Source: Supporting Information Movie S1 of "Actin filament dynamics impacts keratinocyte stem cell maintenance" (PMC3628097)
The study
The authors culture normal human epidermal keratinocytes from newborn foreskin at clonal density on irradiated mouse 3T3-J2 feeder cells. They compare colonies founded by stem/progenitor cells ('growing') with those founded by cells of limited growth capacity ('terminal'), looking at actin organisation and the response to epidermal growth factor (EGF).

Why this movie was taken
It follows one colony classed as 'growing', a label for its type and long-term proliferative capacity, not its behaviour here. Colonies were grown for 6 days without EGF; EGF (30 ng/ml) was then added. Single-panel phase contrast, no fluorescent marker or inhibitor; 37°C, 10% CO2. Images every 5 min for 180 min after EGF; the file may repeat or blend frames. No printed clock or scale bar.

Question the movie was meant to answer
What happens to the colony's outline and area, and to cells at its edge and centre, after EGF is added?

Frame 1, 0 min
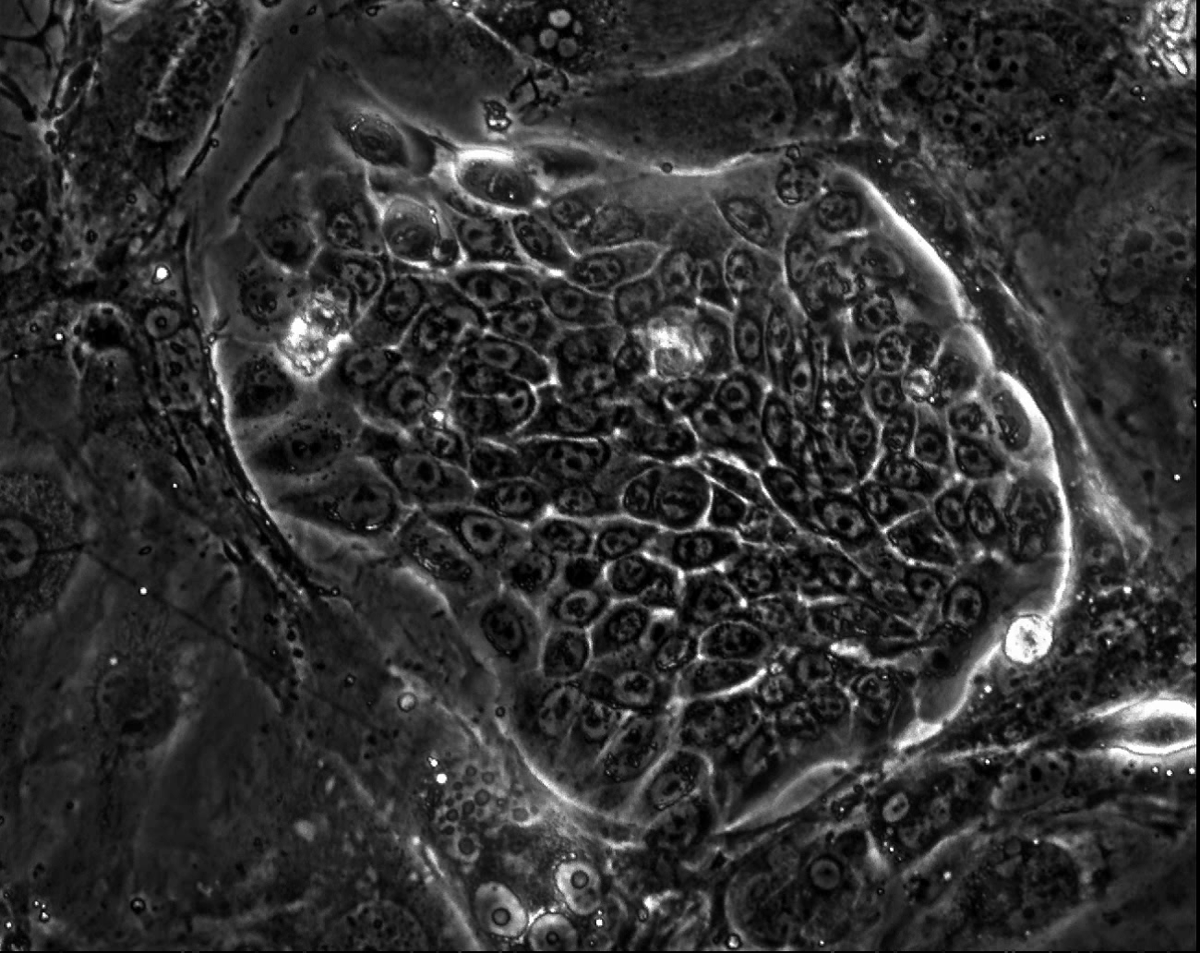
This is a clone of human epidermal keratinocytes, descended from one founder cell and growing as a cohesive sheet among irradiated 3T3-J2 feeder cells. The feeders can no longer divide but supply matrix and growth factors; here they are the large, spread, granular or vacuolated cells that hem in the colony. In keratinocytes generally, cadherin junctions and desmosomes couple neighbours mechanically, and actomyosin tension along the margin opposes outward spreading. EGF acts through its receptor to Rac, ERK and other pathways that remodel actin and promote protrusion and migration. The experiment asks how this balance shifts when EGF reaches a colony grown for six days without it.

At the start the colony is compact. Its interior cells are small, tightly apposed and polygonal or elongated, with nucleoli visible in many nuclei, as expected of a proliferative clone. Edge cells, especially on the left and upper sides, are larger and flatter. Much of the margin is a smooth, continuous arc with a bright phase halo, suggesting a thick, possibly tensed edge, although actin itself is unlabelled. Thin cytoplasm already fronts some edge cells, so the rim is not uniform. The refractile clumps on the sheet are probably shed, differentiating or dying cells. One frame cannot show movement, so this is the baseline.

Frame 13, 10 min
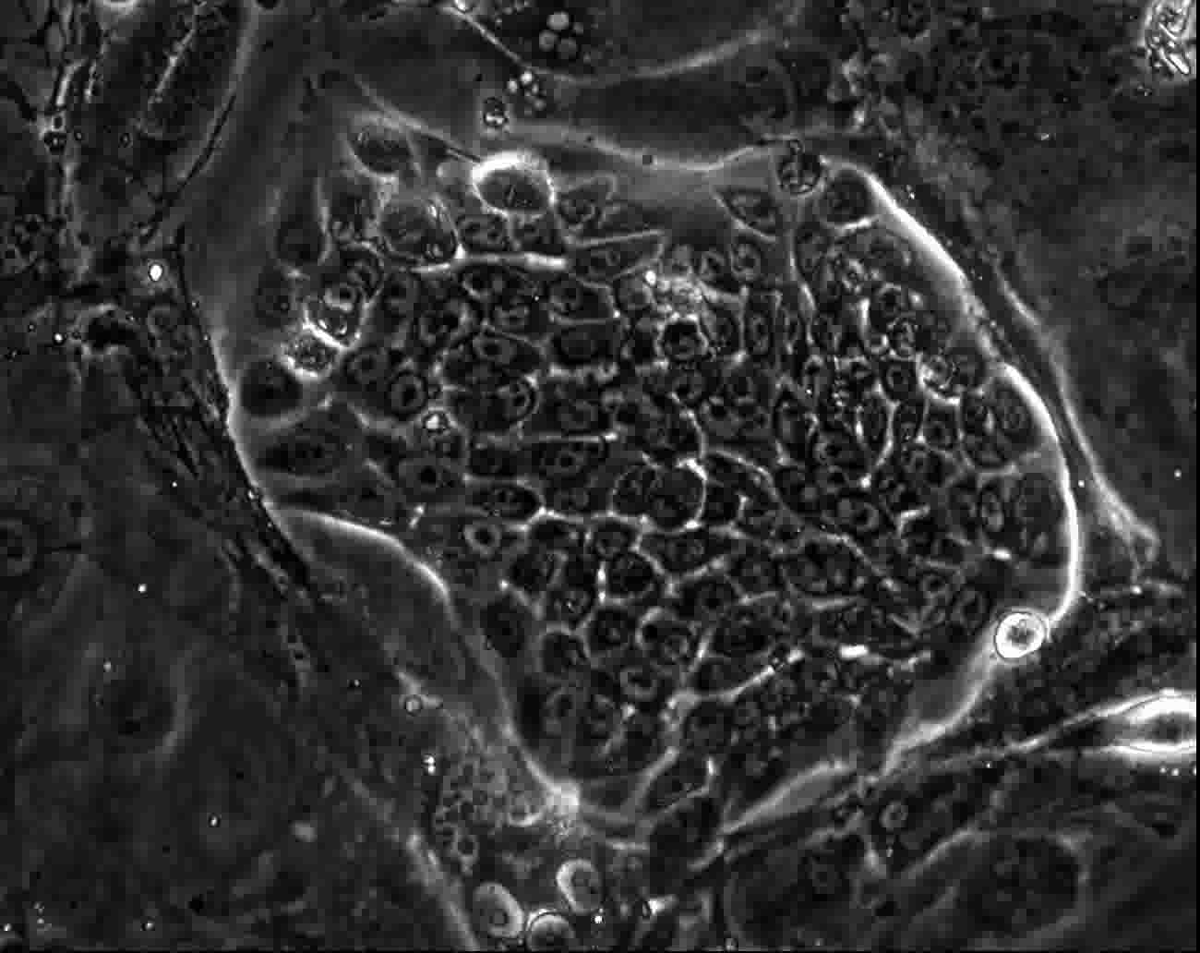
The colony answers first by remodelling its edge, with no clear gain in area in the first ten minutes. Along the lower-left margin, a flat, faint rim has become a sharp, phase-bright ridge lying slightly further in, most of the change coming by 5 min. These edge cells have probably thickened through ruffling or brief contraction. In other epithelial cells EGF reorganises cortical actin within minutes, but phase contrast cannot separate the two, and mechanical or thermal disturbance from adding EGF is another possible cause.

The right margin stays a continuous bright arc. Its notch between two bulges becomes shallower and the edge shifts outward only marginally, so the cells there still hold together as one border. In the interior, neighbours remain packed and joined, with small local rearrangements; image compression now hides finer detail. The central refractile clump has slid away from the cells beneath it, supporting the view that it is loosely attached material on top of the sheet.

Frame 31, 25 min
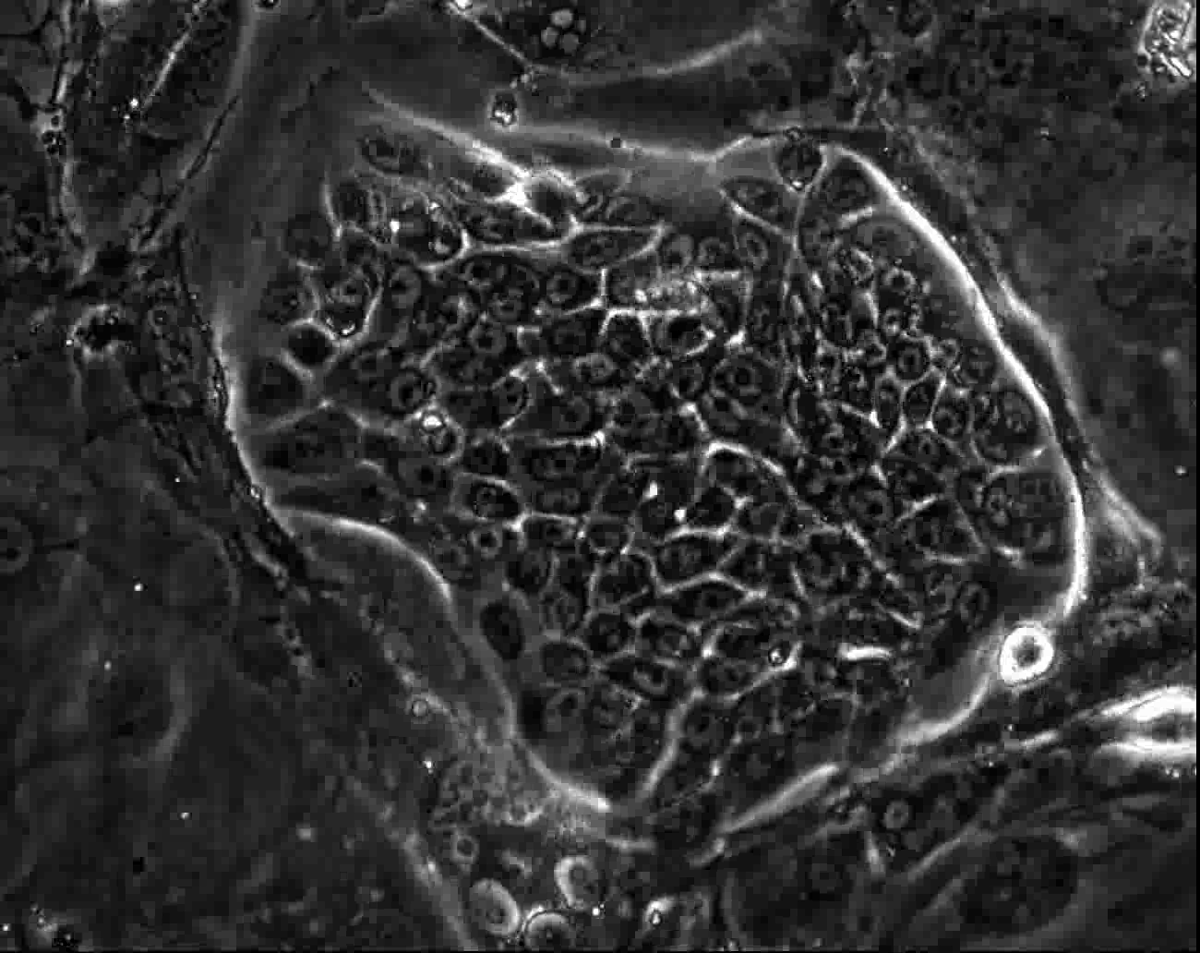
The keratinocytes now begin to push the colony outward along its upper and right margins. Both edges have advanced by about a third of a cell width since EGF was added, and the whole interior sheet has started to drift and widen with them. The gain in area is still only one or two per cent, partly because the lower-left edge has drawn in. On the right, the shallow notch between the two bulges has nearly gone, leaving one smooth bright arc. This fits edge cells that protrude while still mechanically coupled, perhaps by a shared actomyosin cable. The lower-left ridge persists, so it was not just a passing disturbance.

In the interior, many cell borders have brightened into longer, more continuous lines, while neighbours stay joined. The cells have probably become taller at their contacts, or are ruffling there, as EGF remodels cortical actin; a small focus shift could contribute. Gaps are not evident, so this is not scattering.

Near the upper margin, a raised, haloed cell loses its rounded profile between the 15 and 20 min images, leaving narrow bright ridges. It probably flattened or slid among its neighbours; nothing shows it dividing.

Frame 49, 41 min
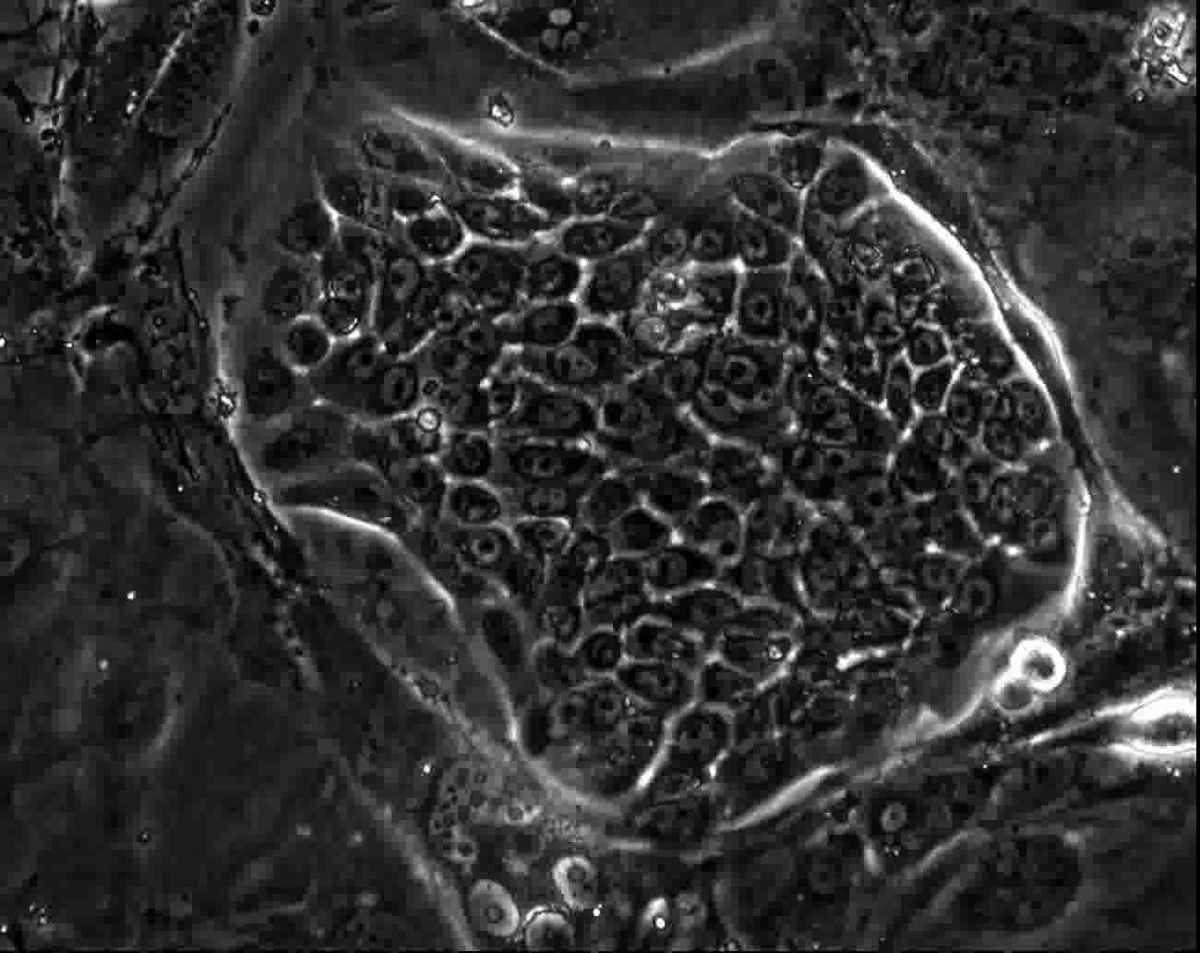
The keratinocytes are now spreading as a sheet while they remodel their contacts. Forty-one minutes after EGF, the right margin and the middle of the upper margin lie roughly half a cell width further out than at the start, and the colony covers about 3–5% more area. The interior sheet widens by a similar amount, so the cells behind the edge are probably flattening and stretching as well as those at the rim.

In the centre, a long, continuous line of borders breaks into shorter segments, and several cells beside it become rounder and more clearly outlined, while phase-bright points between them come together, then fade by about 36 min. Neighbours are probably adjusting tension and ruffling along still-intact junctions; no gaps open. Near the upper edge, the bright ridges left by the formerly raised cell fade further, which favours flattening into the sheet.

The margin is becoming less uniform. The right-hand arc thins where it meets the adjacent feeder, and the bright rim at the colony's bottom edge dims, probably as edge cells flatten, whereas the lower-left ridge persists after its early inward shift. At the lower right, a second, smaller round body emerges beside a rounded refractile cell; a bleb or an uncovered neighbour is as plausible as division.

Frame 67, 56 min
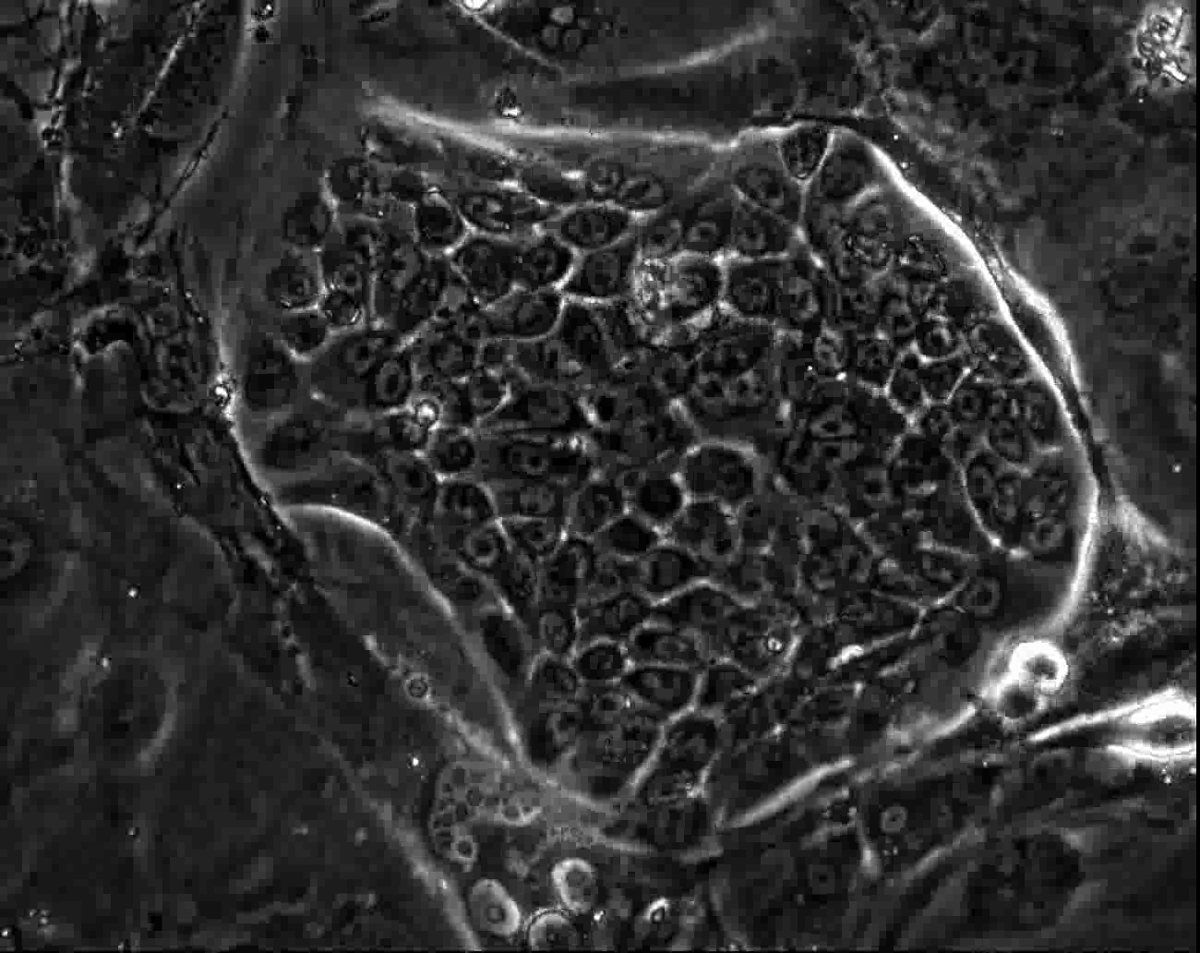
The keratinocytes keep advancing the right and upper margins while they loosen the internal pattern of raised borders. Over these 15 minutes both edges move out by another fifth to a quarter of a cell width, taking the colony to about 5–8% above its starting area. The right edge now presses against the adjacent feeder, whose own border has been displaced outward beside it, so the feeder is yielding to, or withdrawing from, the advancing cells. The kink at that contact is smoothed into the arc.

Just behind the edge, broken border segments link into a smooth curve around a group of cells, and toward the lower right neighbouring borders line up in long, parallel strands. This suggests tension or stretch shared across several cells. Elsewhere, including the bright mesh near the right edge, borders dim and cells look flatter, without gaps.

The lower-left ridge becomes more even, consistent with a coupled edge, and has recovered most of its early inward shift. The second round body persists beside the refractile cell, so a transient bleb is less likely; its origin remains unclear.

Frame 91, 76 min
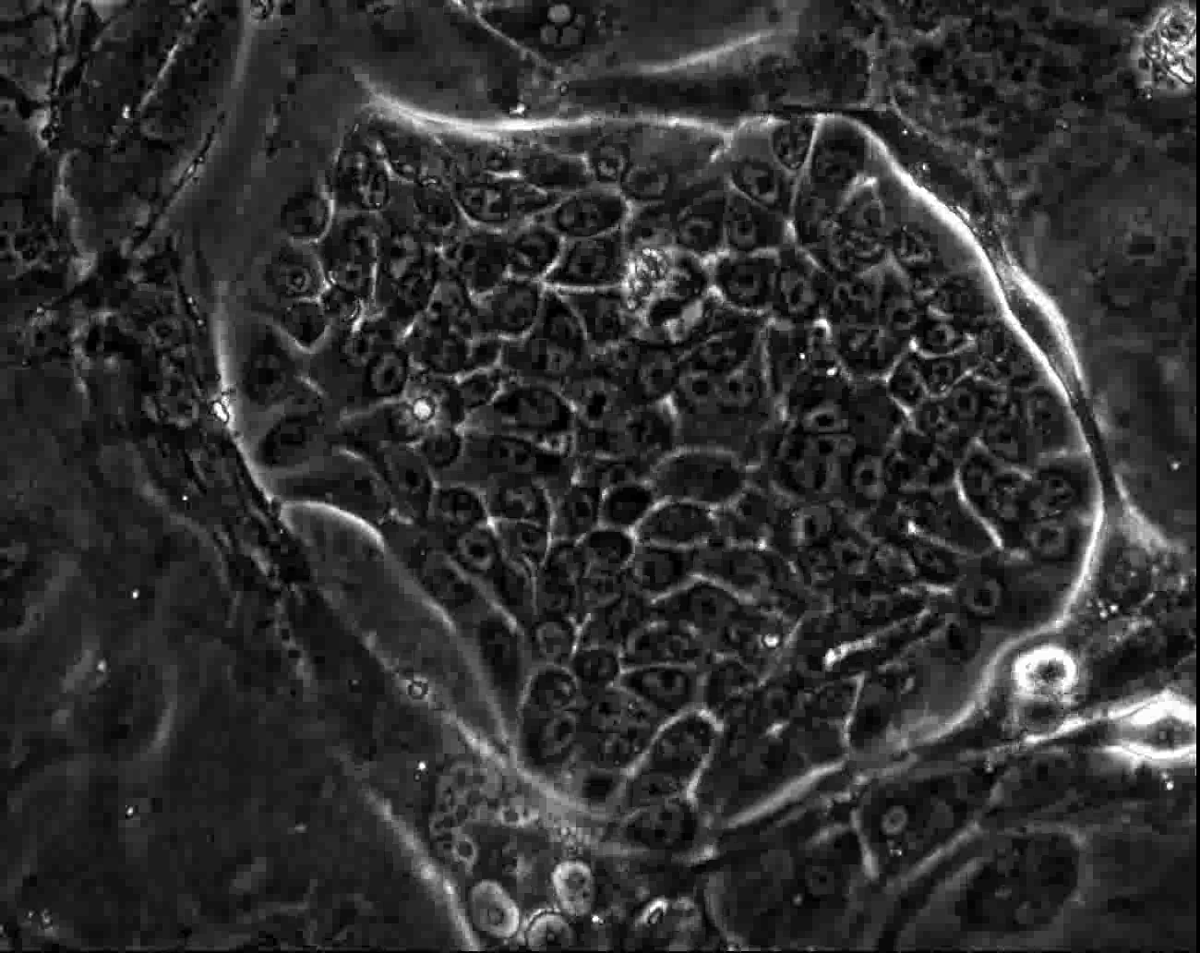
The keratinocytes continue to extend and even out the margin, and the colony is now about 7–12% larger than at the start. Along the top, a streaky border becomes a smooth bright arc, and its right half moves outward by about a third of a cell width. At the lower right, between the 56 and 61 min images, flat cytoplasm with a continuous rim comes into view, curving around the refractile cell. That rim holds almost the same place while the refractile cell moves off it, so most of this is probably an existing lamella being uncovered rather than fast local spreading. The second round body stays beside the refractile cell but loses contrast.

The lower-left ridge fades along most of its length from about 66 min as the edge itself slides slightly outward. Those edge cells are probably flattening into a thin lamella, so this side has switched from drawing in to spreading.

Inside, the curved border behind the right edge straightens, and several central and lower cells elongate with their neighbours still attached. This fits stretch and tension redistributed across a widening sheet, though tension itself is not measured here.

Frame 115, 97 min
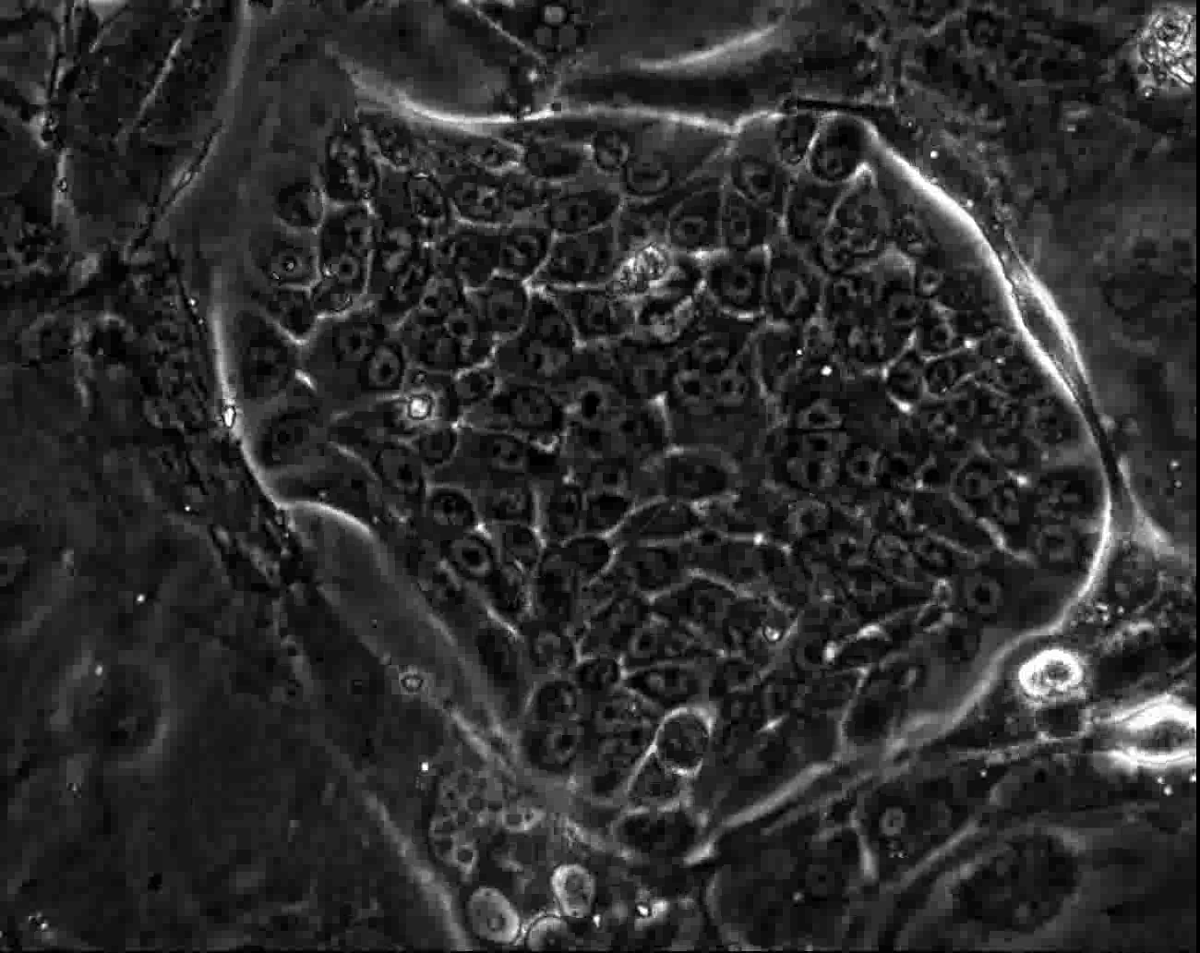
The keratinocytes keep widening the sheet, though more slowly, as they lower and break up their raised borders. The lower part of the right arc and the left part of the upper edge each advance by about a fifth of a cell width, and the fading lower-left edge creeps outward as a thin lamella. The colony now covers about 9–14% more than at the start. The margin beside the feeder pauses, so protrusion is not equal around the border.

Behind the right edge, the long bright border dims into thinner segments from about 82 min, and toward the lower right the bright strand shared by elongated cells shrinks to short pieces. Phase-bright material persists mostly at points where several cells meet. The cells have probably flattened or stopped ruffling along their sides while staying attached at these corners. No gaps open, so junction loss is unlikely. The pattern suggests that the earlier shared strands were transient.

At the upper right corner, the bright line between two edge cells disappears by about 87 min and the rim beside them dims, again suggesting flattening.

Near the bottom, one cell acquires a rounder, fully outlined profile after about 90 min. Local contraction or early mitotic rounding could explain this, but no division is visible.

